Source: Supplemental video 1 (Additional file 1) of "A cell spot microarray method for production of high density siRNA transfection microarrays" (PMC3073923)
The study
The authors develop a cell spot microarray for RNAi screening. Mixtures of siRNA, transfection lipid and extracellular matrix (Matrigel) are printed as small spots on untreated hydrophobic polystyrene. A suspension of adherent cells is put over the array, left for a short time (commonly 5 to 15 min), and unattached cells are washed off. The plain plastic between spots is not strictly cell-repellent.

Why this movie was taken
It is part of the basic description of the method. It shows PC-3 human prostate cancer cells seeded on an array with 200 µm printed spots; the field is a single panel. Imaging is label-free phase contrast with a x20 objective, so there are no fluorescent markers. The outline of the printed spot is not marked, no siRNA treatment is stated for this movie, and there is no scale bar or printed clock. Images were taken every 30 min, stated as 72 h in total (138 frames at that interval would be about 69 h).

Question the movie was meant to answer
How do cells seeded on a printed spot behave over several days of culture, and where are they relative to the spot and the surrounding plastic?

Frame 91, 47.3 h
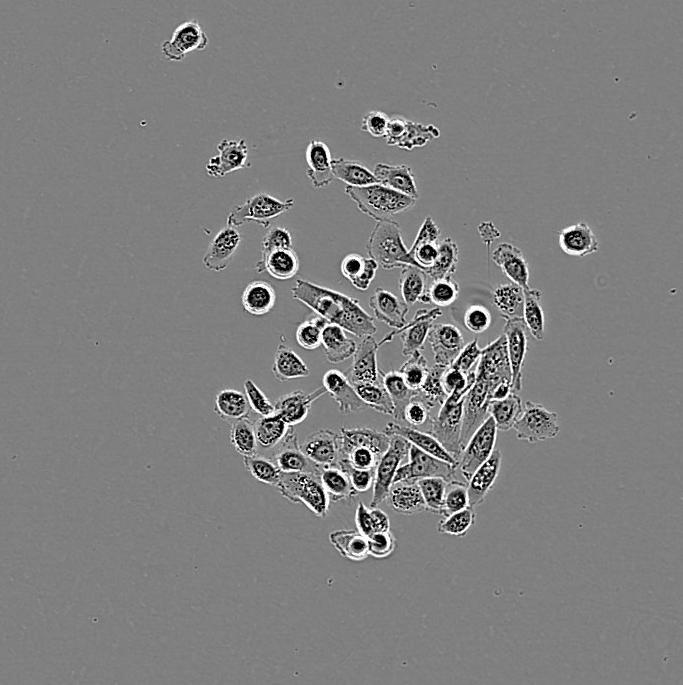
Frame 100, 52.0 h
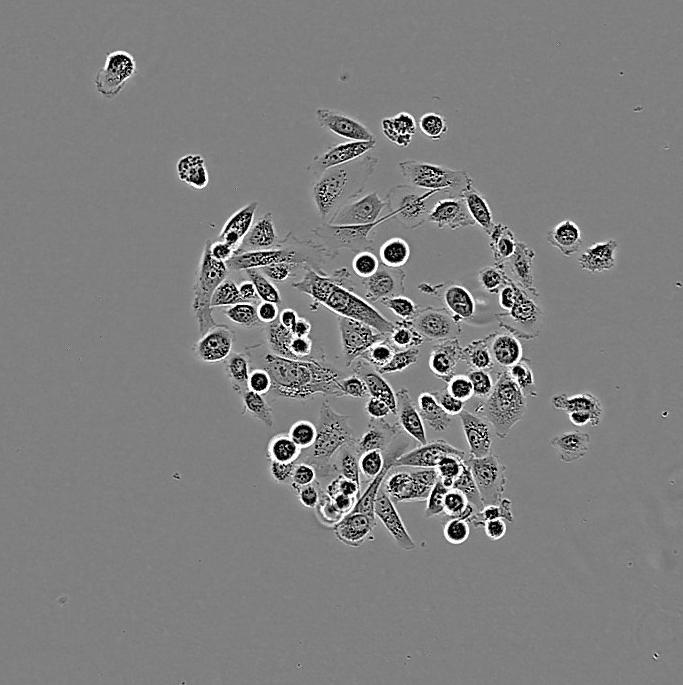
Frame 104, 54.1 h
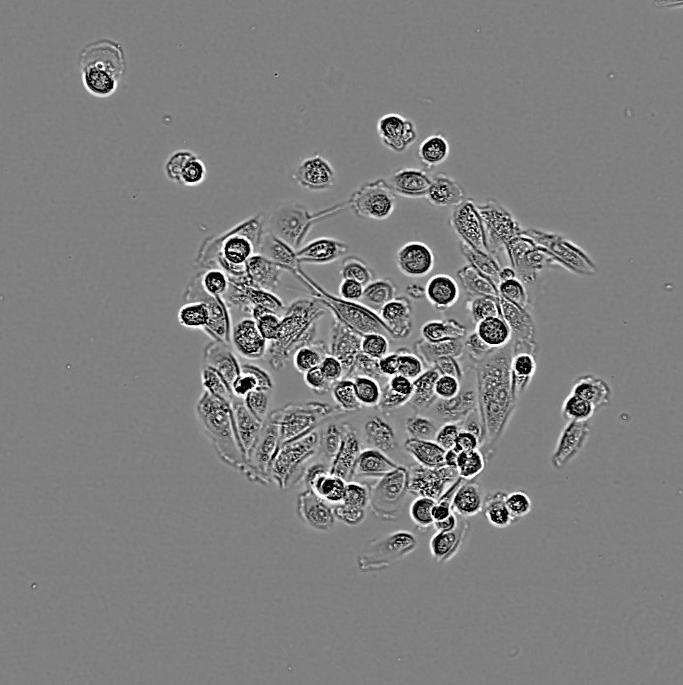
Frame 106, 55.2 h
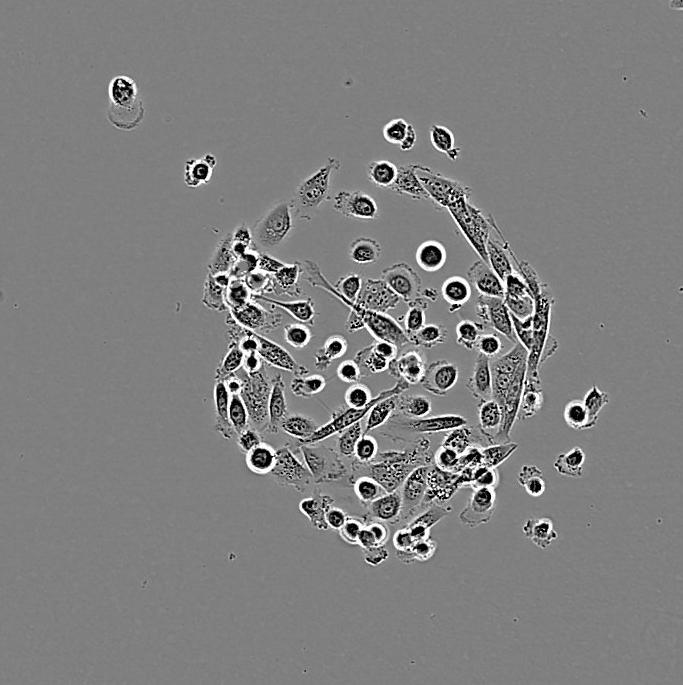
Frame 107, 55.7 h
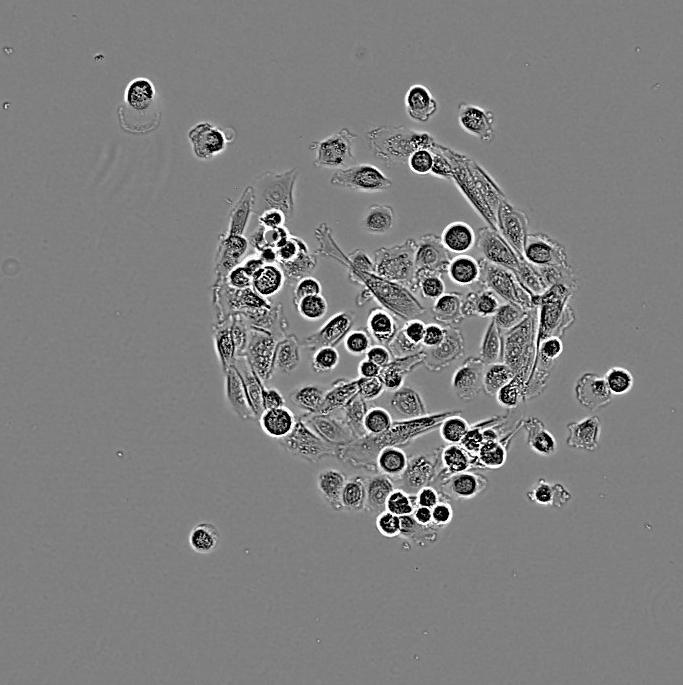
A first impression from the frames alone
The central cell reverses front and rear along one fixed axis for about 22 h without leaving. Seen: from about 45 h to 67.8 h the cell keeps nearly the same diagonal orientation while its broad end and thin tail swap. It has a tail at the upper-left end at 54.1 h, a spatulate tip there at 57.3 h, its bulk there with a tail at the other end at 59.4 h, and a two-ended spindle at 61.0 h. Neighbours rearrange freely around it, and a second spindle lies on the same line at 67.3 h. Inference: axis and polarity may be set separately, with the axis fixed by durable end adhesions, an unseen matrix fibre, or a stable cytoskeletal axis. The notes record each reversal but not the conserved axis.

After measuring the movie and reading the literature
Long-lived central cell flips its bulk once
One cancer cell in the middle of a printed spot stayed stretched between two nearly fixed end points for many hours while its bulk moved once, clearly, from one end to the other, and its axis turned only about 15 to 20 degrees.

First, what could not be tested: nothing in this movie labels adhesions or matrix, and there is no second movie. What follows describes 1 cell with 1 clear swap; its cause is inferred.

A single long cell does sit in the middle of this patch and keep much the same diagonal orientation while its neighbours come and go. I corrected stage jitter with a fixed debris dot, followed the cell in stabilised crops and placed its tips by hand. From frame 84 to 122, about 19 h at the stated interval, it is one spindle at one place. Its axis averages 31 degrees early and 42 degrees late, with extremes of 26 and 48. The axis is conserved but not fixed, and most of the turn comes when the tips are replaced and the cell lengthens (frames 95-106). Afterwards the lower-right tip stays within about 2 px.

The reported repeated reversals reduce to one. In frames 105-111 the body is at the lower right (17 px wide) with a thin tail (4 px) toward the upper left; by frames 113-117 the widths are 7 and 17 px, reversed. From frames 121-123 a second cell takes the lower-right half of the line, so the end of the interval shows two cells.

Is this cell special? Against other interior spindles, with linking that places no limit on angle, its angular spread is 8.7 degrees and 0 of 24 controls are as low (minimum 13.6); loose links may inflate the controls. In a third setting 0 of 16 are as low. With a strict limit, 1 of 6 is as low. Its position is no steadier than many controls in two of three settings, and it does not have the longest track; an earlier result that it did is withdrawn. Orientation coherence is highest here during frames 84-130 (0.68 against 0.59), but emptier windows score as high elsewhere.

The best account is durable end anchorage. The spindle appears at frames 83-84 when a triangular cell lets go of one corner and keeps two, so its axis is inherited from an edge present at frame 76. A hidden fibre or sticky line remains possible, because other cells share both end points. Identity with the earlier broad cell is likely, not proven.

The paper does not discuss this; Figure 1D happens to show the cell, and its stills do not fit a linear clock. Reversal along one axis, static two-ended spreading and footprint confinement are already known on lines and textured surfaces. What is left is one modest example without a designed line.

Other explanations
1. Hidden matrix fibre or sticky line in the printed Matrigel. For: other cells gather at the upper-left point at frames 118-124, and a second cell's tip lies near the same lower-right point. Against: no line visible in phase contrast, and the axis turned by more than 10 degrees. About 20 percent as the main cause; not testable here.
2. Self-laid footprint (known in MDCK and Caco2). For: long occupation of the site. Against: the tips hardly move, whereas footprint oscillators run back and forth and widen their range. About 10 percent.
3. Crowding or tethering by neighbours. For: neighbours touch both tips late on. Against: neighbours turn over, and the axis is present at frames 84-87 and 109-111 when much of the margin is free. About 10 percent.
4. Different cells in turn at the site. Unlikely for frames 84-122 by frame-to-frame continuity, though frames 103-105 include a defocused frame and a large shape change; true for the lower-right half after frame 122. About 5 percent.
5. Stage drift or frame artefact: rejected by registration.
6. Ordinary steady spindle, picked because it is central and conspicuous: not excluded, since 1 of 6 strict controls is as steady in angle and many are as steady in position.

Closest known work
Nearest, PMC8257581 (opened): MDCK cells on fibronectin lines either spread statically, extending both ends without net displacement, or oscillate and reverse within their own footprint over 48-96 h; Caco2 and a subset of RPE1 also oscillate. Same: reversal along one axis, and static two-ended spreading. Differs: axis imposed by the line, isolated cells, many cells counted, runs that can exceed cell length.
PMC5436877 (opened): models melanoma cells with two lamellipodia at opposite ends oscillating out of phase along a post-density axis. Same: opposite ends alternate. Differs: axis imposed by topography.
PMC12392504 (abstract only): cells hop between two adhesive squares. PMC4633180 (abstract only): PC-3 variants rich in giant cells, relevant only if this cell is one.
Left as new: 1 PC-3 cell on a spot with no designed line, whose axis appears to descend from two corners of its earlier shape, with 1 swap. The searches were limited.

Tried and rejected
Stage drift and duplicated frames as the cause. Automatic angle per frame: captured by neighbours, for example at frames 84, 95 and 104-106, so tips were hand-placed. Coherence as sole evidence: emptier windows score as high or higher elsewhere. Longest-track claim: withdrawn, the track continued through other cells, and when cut at 122 it ranks second or third or is broken up. Unusually fixed position: not supported in two of three settings. Multinucleation: several nuclear outlines at frames 76-83, but overlapping cells explain them equally well.

